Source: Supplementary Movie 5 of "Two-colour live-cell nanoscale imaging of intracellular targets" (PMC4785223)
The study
The authors develop a way to label two proteins inside living cells for STED super-resolution microscopy, using the membrane-permeable dyes ATTO590 and SiR attached to SNAP and Halo tags, and try it on several organelles and membrane proteins.

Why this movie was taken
It is the plasma-membrane example. COS-7 (monkey kidney) cells express SNAP-tagged clathrin light chain labelled with ATTO590 (green, marks clathrin-coated pits) and Halo-tagged transferrin receptor (TfR-FM4-Halo) labelled with SiR (magenta, an endocytic cargo). The receptor is first held aggregated in the endoplasmic reticulum; a solubilizing drug added for 1 h before imaging releases it to the plasma membrane and endosomes. Single panel, 10.24 µm wide (20 nm pixels), filmed at 22 °C, one two-colour frame about every 2 s; the printed clock runs from 00:00 to 00:38 (min:s) over 20 frames. Images were bleaching-corrected and deconvolved. Scale bar 2 µm.

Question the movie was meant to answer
At this resolution, what do the clathrin structures look like, where is the receptor relative to them, and how do both behave over time?

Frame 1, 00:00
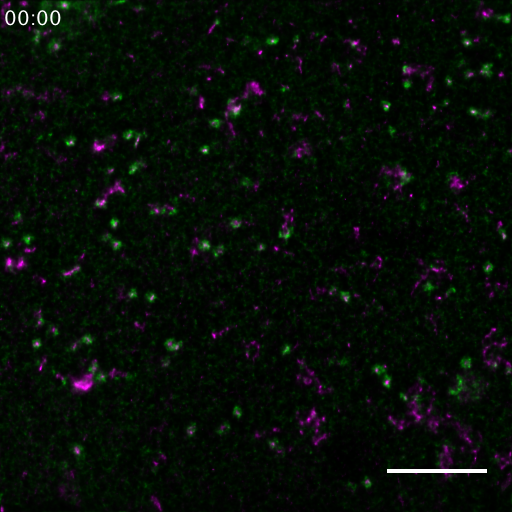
Clathrin-mediated endocytosis concentrates transferrin receptor into small membrane buds. From other work, AP2 adaptors grip the receptor's cytoplasmic tail and recruit clathrin triskelia, whose lattice helps stabilise the curving membrane. Dynamin cuts the neck, the coat comes off, and the vesicle delivers receptor to endosomes, which return most of it to the surface through tubular carriers. Here a releasable receptor has had an hour to leave the ER and populate this circuit. The movie asks how coat and cargo are arranged at a scale where ordinary confocal would merge them, and how long each arrangement lasts.

At the start, the pathway is already loaded. Most clathrin structures are compact, roughly 150–200 nm across, and about six in ten hold receptor at their middle, far more than chance overlap would give. Some, perhaps a third, show a brighter rim around part of the coat and a few a nearly closed ring, as expected for cargo inside a curved coat seen in optical section; others look filled, and a few carry almost no receptor. Receptor also lies outside these coats, in short rods, strings, loose clusters and a few large bright bodies, probably tubular and vesicular endosomes. Several of these have clathrin at one end or along one side, which could be clathrin on the endosome itself or a pit lying nearby. A single frame cannot separate these, nor distinguish growing pits from stable ones or freshly pinched-off coated vesicles.

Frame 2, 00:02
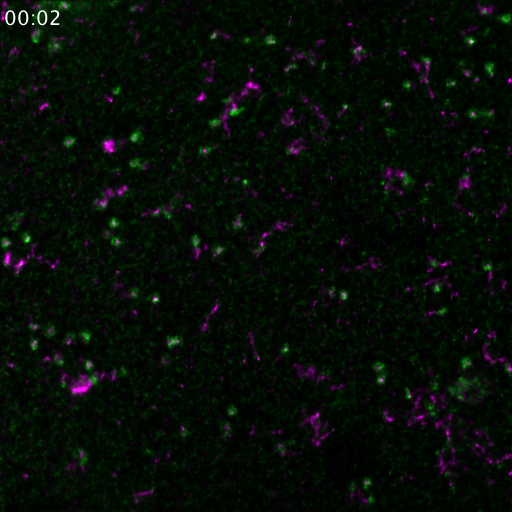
Two populations separate by speed. Most isolated clathrin coats, about six in ten, are found within 100 nm of where they were, many still enclosing a receptor core, as expected for pits held to the plasma membrane by adaptors and the cortex. In other work pits take tens of seconds or more to mature (PMC5927468), so 2 s should show little progress.

Receptor outside these coats rearranges faster: only about a third of its bright spots are found again at the same place. Near the neighbouring pair of stable pits, receptor networks change their branches and gaps; elsewhere a small loop gives way to a thin strand and new rods appear. This fits tubular endosomes, probably pulled by microtubule motors and flexing in and out of focus, rather than receptor diffusing in flat membrane. At this interval individual tubules cannot be matched reliably, and movement during scanning may break up their outlines.

Some receptor strands still carry clathrin at an end or side. A broad clathrin patch also persists, with receptor spread only faintly through it, perhaps a flat lattice or a coated endosome.

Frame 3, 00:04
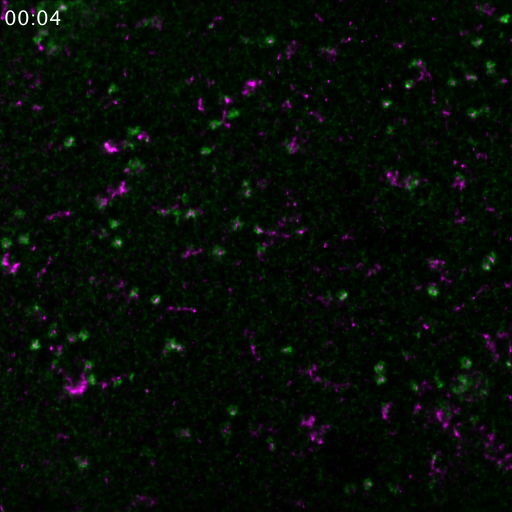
The receptor-carrying endosomes keep remodelling while most clathrin coats hold their places, including the neighbouring pair of pits and the row above the large receptor body. Several coats still enclose a receptor core, so these 2 s again show little pit maturation.

Large endosomes appear to be the slower part of the receptor pool. The big body keeps its position and turns more cup-like, while a receptor strand beside it now reaches farther out with clathrin along it and at its tip. This suggests a fairly stable endosome with a changing tubule, perhaps bearing endosomal clathrin. Elsewhere, a slanting rod is gone and a similar one, about 0.5 µm long, lies crosswise roughly 0.6 µm away. One tubule carried by motors could do this, but so could two different tubules crossing focus.

Not all clathrin is anchored. A spot touching receptor vanishes, leaving receptor nearby, while a receptor-bearing clathrin structure appears about 0.5 µm away. Movement with an endosome is likelier than uncoating, though neither is proven.

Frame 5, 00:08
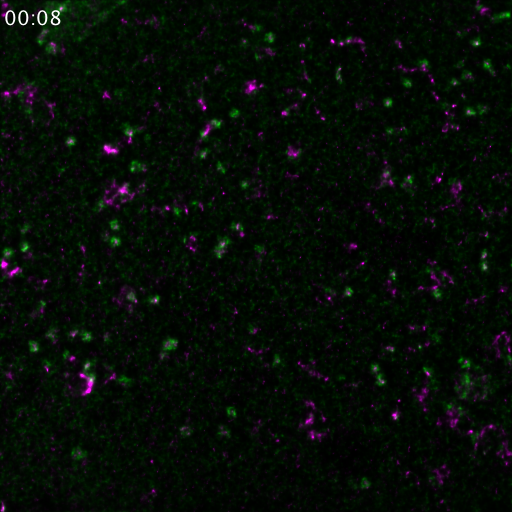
The receptor-carrying membranes now appear to be moving past a largely fixed set of coats, so some contacts between the two are probably only brief passes. Above and left of centre, two clathrin coats stay within about 100 nm while the receptor strand between them swings away, and by 00:08 a short receptor rod lies on the far side of one coat. Similarly, the strand beside the large receptor body shortens to a stub while clathrin remains near its former tip. This weakens my earlier suggestion that this clathrin belonged to the tubule.

A minority of clathrin may be mobile. The receptor-bearing clathrin structure that appeared at 00:04 is gone by 00:06, and a single clathrin spot stands about 0.6 µm away then and about 0.6 µm farther at 00:08, each at a place that was empty 2 s before. One clathrin-coated carrier could do this, though the link between frames is a guess.

On the large body, the receptor-rich cup shifts over 4 s from the base to the side touching a clathrin structure. Probably a rounded endosome is turning, or receptor is redistributing along its membrane; tilting through the focal plane could look the same. Nearby, the crosswise rod lasts to 00:06 and is gone by 00:08, while the elongated receptor body above opens into a mesh. The isolated pits, several still holding receptor, show no clear maturation.

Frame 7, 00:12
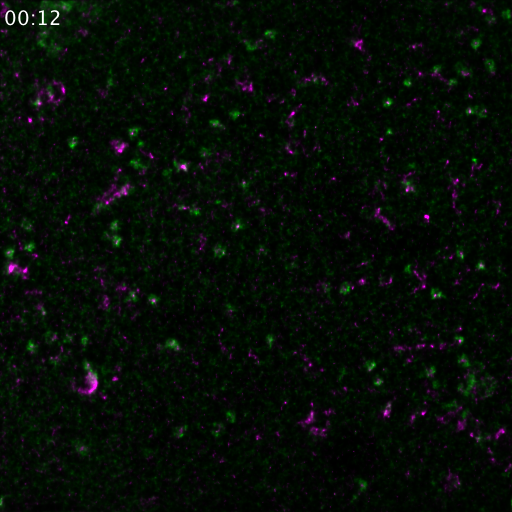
Endosomes carrying receptor keep changing shape while the coats beside them stay put. The meshwork body narrows within 2 s, and by 00:12 it is a strip about 0.8 µm long with receptor along both edges. Clathrin stays near its lower end throughout, so this is probably one endosome being drawn out or rotating edge-on. The branched network farther up gives way to a ring about 0.5 µm across, perhaps a rounded endosome coming into focus.

The receptor rod between the two coats leaves and both coats remain, supporting brief contact. A counterexample appears near the broad clathrin patch. A receptor strand 1 µm or more long, with clathrin at its rear end, moves toward the neighbouring pair of pits: in 2 s the clathrin shifts by about 0.55 µm and the leading end by about 0.8 µm. If these are the same objects, that clathrin rides on a motor-driven tubule. Above centre, a dense receptor body bearing clathrin stands at 00:12 where only a thin receptor strand lay at 00:10. A pit would hardly fill so fast, so an endosome arriving or coming into focus is likelier.

The large body's crescent again covers its base as well as its side, so my earlier shift was not one-way. Most isolated pits still show no clear maturation.

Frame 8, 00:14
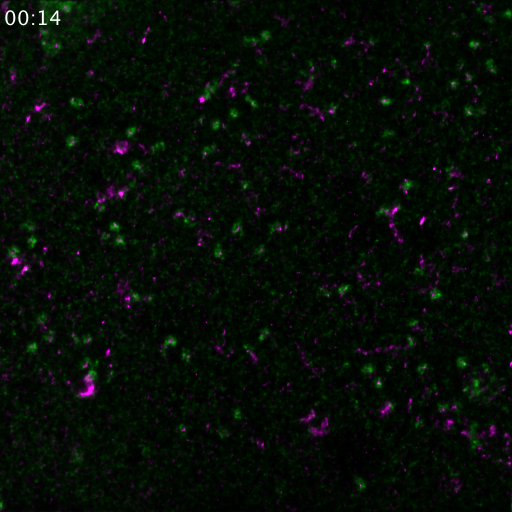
A receptor-carrying tubule probably continues to travel with clathrin at its rear end. The strand near the broad clathrin patch has moved on along the same course, its trailing clathrin end by nearly 1 µm and its leading end by about 0.7 µm, and no clathrin remains at the former place. Two successive shifts in the same direction strengthen the case for endosomal clathrin on a motor-driven tubule; about 0.4–0.5 µm/s fits microtubule transport.

The ring seen near the cell area's upper corner at 00:12 is gone, and two short, receptor-dense rods lie within about 0.7 µm of its place. The endosome may have collapsed into tubules, or left focus as others entered. The drawn-out strip breaks into clumps, with clathrin still near its lower end, while the compact body above opens into a small receptor ring. Right of centre, a receptor tubule about 0.6 µm long now springs from a receptor body flanked by clathrin.

The receptor body bearing clathrin that appeared at 00:12 is already gone, leaving only faint receptor. So short a stay fits an endosome or coated carrier passing through focus better than a pit uncoating. The neighbouring pair of pits remains, still without clear maturation.

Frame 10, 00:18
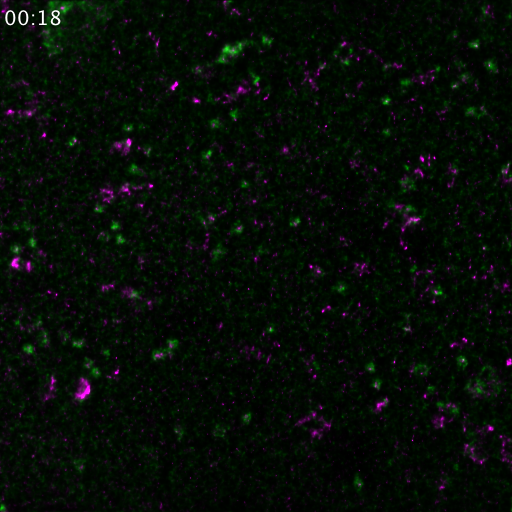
A receptor endosome bearing clathrin appears to extend a tubule and then move with it. Right of centre, the receptor strand rooted at a clathrin-flanked body grows by about 0.5 µm to roughly 1.1 µm by 00:16 while its base holds place. By 00:18 the strand is shorter, and the body and its clathrin have shifted together by 0.4–0.5 µm. Motor pulling would fit both the extension and the shift, and the shared step suggests that this clathrin sits on the endosome, although the tip may simply have left focus. On the large body, receptor reaches sideways at 00:16, and by 00:18 a separate receptor strand lies about 0.6 µm away. This is a candidate for tubule fission, perhaps a recycling carrier, but an unrelated tubule passing by is not excluded.

Near the top, a clathrin structure about 0.6 µm long turns bright at 00:18. A coat that large is unlikely to assemble in 2 s; a clathrin-bearing endosome or Golgi-derived membrane entering focus is likelier. The clathrin-tipped traveller can no longer be traced, so its transport remains supported by just two steps. Many isolated pits and the broad clathrin patch persist.

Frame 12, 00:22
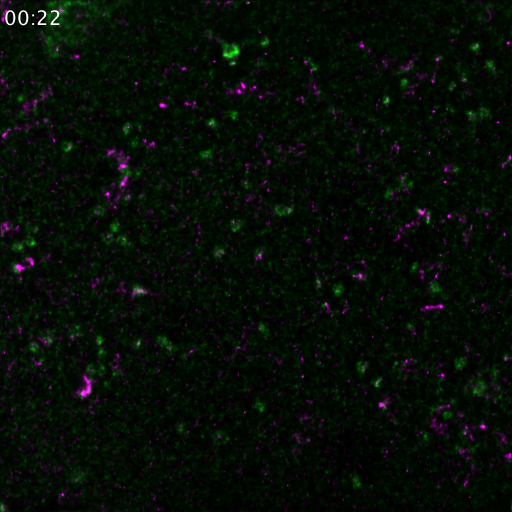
Two receptor-carrying endosomes appear to close in on each other around a clathrin structure that hardly moves. In the left half of the cell area, the gap between them shrinks from about 0.6 µm to 0.2 µm in two steps, until the bodies flank that clathrin. Probably they are carried or stretched toward one another. Docking before fusion is possible, but the frames show only closeness, and one of them may merely be brushing a pit.

The clathrin-bearing endosome right of centre keeps moving as a unit. At 00:20 its receptor forms a small ring with clathrin on both sides and a tubule hanging from it, and by 00:22 receptor and clathrin lie about 0.5 µm away, the tubule stretched out behind for about 0.8 µm. This repeated shared movement favours clathrin on the endosome over a pit at the membrane.

Below the pair of coats at the left edge, two receptor bodies are joined by a curved strand, as they also were at 00:06, suggesting one endosome whose connection moves in and out of focus. The large body thins to a crescent with an upward extension. The separate strand beside it is gone by 00:20, leaving its origin by fission unsettled.

The large clathrin structure near the top rounds up into a receptor-poor ring about 0.35 µm across. This fits a clathrin-bearing organelle turning or rounding better than assembly of a pit. Many isolated pits still hold place.

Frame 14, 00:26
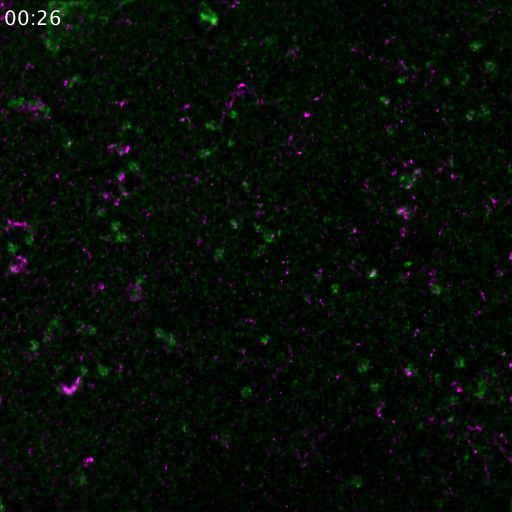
Receptor-carrying endosomes separate, round up and send out tubules without any lasting merger. The two bodies flanking a clathrin structure draw apart again, to about 0.4 µm by 00:26, so their approach probably did not lead to fusion. The large clathrin ring near the top lies about 1 µm away by 00:24, then stays close to that new position. If it is the same object, it is a clathrin-bearing organelle carried along, since pits at the membrane do not travel that far. The endosome right of centre goes a further 0.2 µm at 00:24 with clathrin still attached; at 00:26 a receptor body with a tubule lies over 0.5 µm back, with little clathrin. It may have reversed, as cargo pulled by opposing motors can, or another endosome may have taken its place.

A short receptor rod farther down lies about 0.9 µm farther along its own long axis at 00:24, as expected for a tubular carrier on a microtubule, and is gone by 00:26. Upper-centre clumps give way to an arched tubule over 1 µm long, while the joined bodies at the left edge close into a ring.

In the row of coats above the large receptor body, one with a receptor core, first seen there at 00:20, persists to 00:24 and is missing at 00:26, while the paired coats beside it remain. So short a stay is brief beside the tens of seconds reported for maturing pits (PMC5927468), so a coated vesicle or endosome crossing focus is at least as likely as scission with uncoating.

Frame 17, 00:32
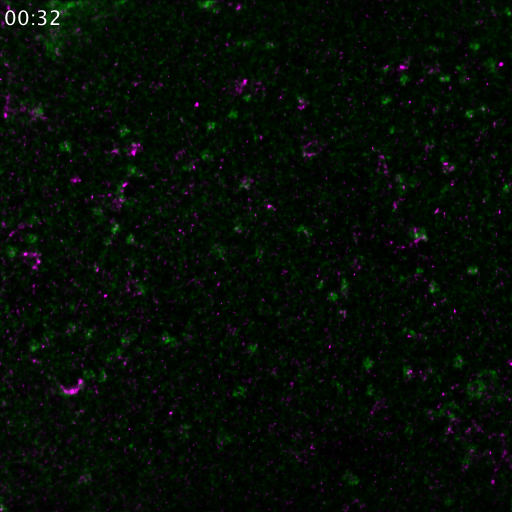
Endosomes carrying receptor keep extending and collapsing tubules, and one appears to carry clathrin with it. Right of centre, a receptor body gains a clathrin arc along its side by 00:30, and by 00:32 receptor and clathrin form a compact mixed body about 0.5 µm from the starting place, where no clathrin had stood before. Their shared shift, like the earlier ones of the endosome in this area, favours endosomal clathrin, though a tubule meeting a separate clathrin structure could look similar. The arched tubule reaches farther sideways at 00:28, breaks into a row of spots at 00:30, then leaves a clump at its apex, perhaps through retraction or fragmentation.

Below this area, a compact coat with a bright receptor core at 00:26 is dim at 00:28 and gone by 00:30. It was not there at 00:24, so its whole visit lasts under 6 s, which suggests a coated vesicle or endosome passing through focus rather than a pit completing its life. In the row above the large receptor body, a receptor-holding coat again stands at 00:28 about 0.3 µm from the one missing at 00:26, so that loss too may have been only a shift or a change of focus. Near the brief coat, bright receptor touches another coat only at 00:28 while that coat persists, again suggesting passing contact. Several isolated coats and the broad clathrin patch remain, and the two bodies that once approached each other stay apart.

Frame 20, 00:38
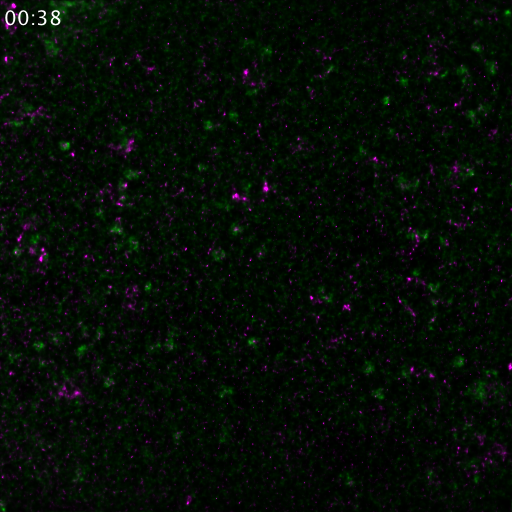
A receptor-carrying endosome near the centre may be dividing. A bright receptor body, not seen there at 00:32, appears at 00:34 and is replaced by two about 0.5 µm apart at 00:36, which lie slightly over 0.6 µm apart by 00:38. Motors pulling on opposite ends would fit, but because the first body itself arrived so suddenly, a second endosome entering focus is not excluded.

Right of centre, the mixed body of receptor and clathrin appears to have paused. Its clathrin stays within about 150 nm for 6 s and forms two lobes about 0.25 µm apart, while receptor makes a bright core inside one of them at 00:36 and a beaded strand trailing away at 00:38. Clathrin arrived at this spot only at 00:32, together with receptor, so an endosome carrying clathrin that has come to rest is likelier than a tubule passing a long-standing pit.

The large receptor body roughly keeps its place but turns from crescent to clump to loose mesh, probably by rotating or changing shape. The neighbouring pair of pits lasts to the end, now about 0.6 µm apart against 0.3 µm at the start, and so does the broad clathrin patch. Over 38 s, then, about a quarter of the starting coats can be followed throughout while receptor endosomes remodel within seconds; no pit can be shown completing scission.

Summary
Clathrin coats gather transferrin receptor into membrane buds; from other work, pinched-off vesicles uncoat and feed endosomes, which return receptor through tubular carriers. After an hour of release, receptor already occupies both compartments at 00:00: inside about six in ten clathrin coats and in separate rods, networks and larger bodies. Many coats then stay nearly fixed from frame to frame, as expected for pits anchored at the plasma membrane, and about a quarter can be followed until 00:38. Receptor endosomes remodel within about 2 s, probably through motor pulling and turning in and out of focus. The large receptor body changes from compact (00:00) to a mostly crescent shape (00:04–00:32) to loose mesh (00:38). A tubule arches over 1 µm by 00:26 and later breaks up. Two endosomes approach a coat by 00:22 and part by 00:26 without visible merger. Some clathrin travels: at the rear of a tubule (00:10–00:14), with a receptor endosome right of centre that shifts by up to about 0.5 µm per frame (00:16–00:24) and probably again to a new resting place (00:32), and as a large ring (00:22–00:24). Individual coats vanish, several after only one to three frames, which suggests passage through focus; scission and uncoating are not shown.

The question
The movie answers this partly. Structure is clearest early: at 00:00 and 00:08 clathrin structures are roughly 150–200 nm across, perhaps a third with a partial ring and few with a complete one, and most hold receptor at their middle. Much receptor lies outside coats, in probable endosomes and tubules, sometimes touching clathrin. The contrast in dynamics is also clear: after 2 s about 64% of bright coats, but only about 33% of bright receptor spots outside coats, are found within 100 nm (5% and 8% by chance), and after 20 s 32% against 13% (5% and 7% by chance). Maturation is not resolved, because 38 s is short, there is no membrane or dynamin marker, and focus can explain disappearances. By 00:38 the signal is noisier, so fading receptor cores need not mean cargo loss.

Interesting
First, clathrin meets receptor endosomes in two ways. Receptor rods pass or touch fixed coats, as around 00:08–00:12 and at 00:28, whereas right of centre clathrin and receptor move together, which favours endosomal clathrin. Tubules might be delivering receptor near pits, or merely crossing them; any function is speculative. Faster volumetric imaging with an endosomal clathrin adaptor and a surface-exposure receptor reporter, compared with randomised coat positions, would separate these.

Second, the broad clathrin patch, about 0.6–0.7 µm across, lasts all 38 s. It holds faint, spread-out receptor at first and almost none by the end, though receptor also fades in the coats. It could be a flat lattice that concentrates this cargo poorly, or a coated organelle. Persistence is clear, identity is not. AP2 and endosomal markers, TIRF and correlative electron microscopy would decide.

Third, the neighbouring pits beside that patch move apart, from about 0.3 µm at 00:00 to nearly 0.6 µm at 00:38, mostly after 00:08. Slow cortical rearrangement or separation of linked coats could do this. I am moderately sure of the spacing and unsure of the cause. Drift-corrected tracking of many pairs, with and without actin inhibition, would test it.

